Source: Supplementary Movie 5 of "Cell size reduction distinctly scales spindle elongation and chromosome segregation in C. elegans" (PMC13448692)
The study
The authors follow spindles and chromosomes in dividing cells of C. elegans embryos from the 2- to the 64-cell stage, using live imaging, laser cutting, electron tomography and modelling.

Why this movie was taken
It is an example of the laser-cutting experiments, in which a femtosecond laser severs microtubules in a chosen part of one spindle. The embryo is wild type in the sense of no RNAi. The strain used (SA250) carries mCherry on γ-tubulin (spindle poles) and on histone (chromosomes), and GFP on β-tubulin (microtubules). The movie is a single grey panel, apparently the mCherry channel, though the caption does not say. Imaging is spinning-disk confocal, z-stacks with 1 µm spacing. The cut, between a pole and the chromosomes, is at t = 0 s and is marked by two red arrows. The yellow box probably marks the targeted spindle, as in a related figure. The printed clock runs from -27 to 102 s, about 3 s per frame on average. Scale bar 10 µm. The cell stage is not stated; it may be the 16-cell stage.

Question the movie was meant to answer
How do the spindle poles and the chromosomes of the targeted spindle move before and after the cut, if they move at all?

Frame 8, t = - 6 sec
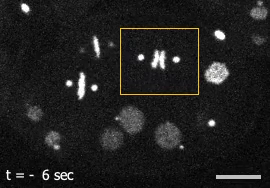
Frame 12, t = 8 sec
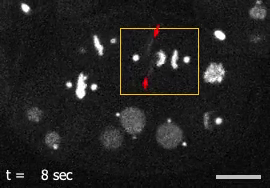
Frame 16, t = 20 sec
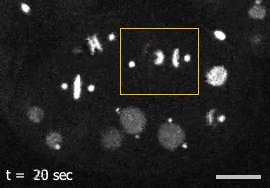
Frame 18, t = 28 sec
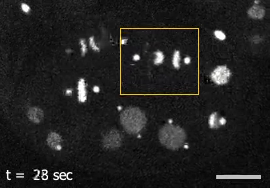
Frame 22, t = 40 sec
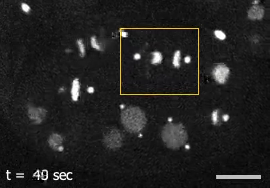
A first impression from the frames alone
The cut-side plate cups with its centre toward the midzone and its rims toward the lost pole, opposite to what a central midzone push alone would give. The plate is a shallow chevron at 0 s and a deep cup by 5-8 s, concave toward the freed pole; the sister changes much less. If poleward pull vanished evenly and the midzone pushed on the centre, the middle should bulge toward the lost pole. Instead the middle stays nearest its sister. Inference: just after the cut the midzone may act as a central tether that transmits the recoil of the intact half, or surviving peripheral microtubules may still hold the rims. The later resumption of separation could then mark a change from tether to pusher or slider.

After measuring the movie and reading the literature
Severed chromosome plate cups toward its lost pole
In the one laser-cut spindle that can be seen, the chromosome set cut off from its pole folded within five seconds into a deeper version of the curve it already had, with its edges toward the lost pole; why it folds is untested.

What could not be tested comes first: there is one cut spindle, no z data, no off-target control and no tubulin series. The bend is seen; its cause is not tested.

The cup is real in that spindle (1 of 1). Before the cut both sister plates bow slightly, centres toward each other and rims toward their own poles (0.22 µm). At 0 s the cut-side plate is no more bent. From 5 to 17 s it measures 0.52-0.62 µm, while its sister never exceeds 0.33 in 34 frames. It also shortens from 4.0 to 3.3 µm. The paper prints the same cup in Fig. 4d.

The direction is ordinary. The three usable plates of two uncut spindles cup the same way in every measured frame; a fourth, spoiled by compression, mostly does not. At matched plate separation the uncut plates measure 0.03-0.41 µm, in only four plate-frames. One of the three reaches 0.58 µm late in anaphase. The cut thus seems to make a normal bend earlier and deeper, not to reverse it, and depth alone is not unique to cutting.

Forces: the two plates move together about 1.3 µm toward the intact pole. For 11 s the gap between their centres stays near 2.8 µm while the rims open by about 0.2 µm. Separation nearly stops, at 0.009 µm/s, then resumes at 0.047. The paper's Table S7 shows the same tendency at all five stages after pole cuts (16-cell: 0.050 against 0.065 µm/s), although its text calls the motion largely unchanged. A reviewer had already argued that the plates stay physically connected. This supports a holding midzone. It does not support reading the cup as the sign of a tether-to-pusher switch: the cup persists while the centre gap grows from 3.0 to 5.2 µm. The premise that a push must bulge the middle poleward is also unsafe, because interpolar microtubules run round the plate edges in a 16-cell tomogram.

Preferred account, about 50%: without pole-side microtubules an already cupped plate collapses further, perhaps started by drag. Central holding by the midzone is the main rival. Surviving rim attachments are unlikely, since the pole moves 3.6 µm further away and no tubulin bridge shows at 3 s. Laser damage and plate rotation stay open.

Nearest papers opened: the source, and PMC12669695, where human chromosome masses bend around an abnormal pole. New here is only the measured time course against sister and uncut plates. Yu et al. 2019 was not read. The authors' 53 pole-cut spindles (Fig. S3) could settle whether it repeats.

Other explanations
Not exclusive. 1) Midzone holds the plate centre during recoil: for, constant centre gap and rims opening ~0.2 µm, near-stop in separation (0.009 µm/s); Table S7 shows slower separation after pole cuts than in controls at all five stages; against, cup outlasts the slow phase. About 30% as cause of the bend. 2) Midzone pushes mainly on the rims: for, interpolar microtubules run round plate edges in the 16-cell tomogram (Fig. 5, Movie S9), so the premise that push must bulge the middle poleward is unsafe; against, separation nearly stops as the cup forms. About 15%. 3) Surviving peripheral microtubules hold the rims: against, pole moves 3.6 µm further from the plate, rims move the other way in the lab frame, and no bridge is visible in Fig. 4c. About 5-10%. 4) Laser damage to chromatin: cut passes close by and leaves a faint scar; no off-target control. About 10%. 5) Rotation of a 3D-curved plate: a flat tilted plate cannot look concave, but a curved one can change its view; no z data. About 10%. 6) Saturation or compression: threshold s.d. 0.02-0.04 µm, and Fig. 4d shows the cup; under 3%.

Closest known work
Nearest opened: PMC13448692 (source), same spindle with the cup visible in Fig. 4d but unremarked; coupling in its review file; slowing in its Table S7. New: measurement of the bend against time, sister and uncut plates. PMC12669695 (opened, passages): HeLa chromosome masses bend around poles with excess NuMA; same geometry, but the pole is present. PMC10634869 (opened, passages): centrosome severed from the spindle in zygotes, poles tracked; no plate shape in passages read. PMC12621997 (opened, passages): midzone, not half-spindle, cut; poleward chromosome displacement, no plate bending in passages read. Abstract openings only: PMC13081819 (mammalian midzone transmits force under needle pull), PMC6066604 (crane-fly chromosomes speed up after kinetochore microtubules are cut). Yu et al. 2019 (MBoC), the key earlier cutting study, was not found and not read, so absence from print is not established.

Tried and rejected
Cup starting at 0 s: rejected, no deeper than at -3 s. Depth unique to cutting: rejected, one uncut plate reaches 0.58 µm late. Same sign in every plate: not so if the smeared plate is counted (7 of 26 frames positive). Pole-side edge concavity: near 0 at threshold 90, 0.2-0.3 µm at 130 for 5-17 s, so it depends on threshold although the midline does not. My first statement that pole cuts show no general slowing (by eye, Fig. S3) was wrong: Table S7 shows slowing at all five stages. Drift: rejected, about 1 px for nuclei against 6 px for plates. Movie S1 histone too weak for plate shape; tomograms S6, S8 give no clear curvature in perspective view.

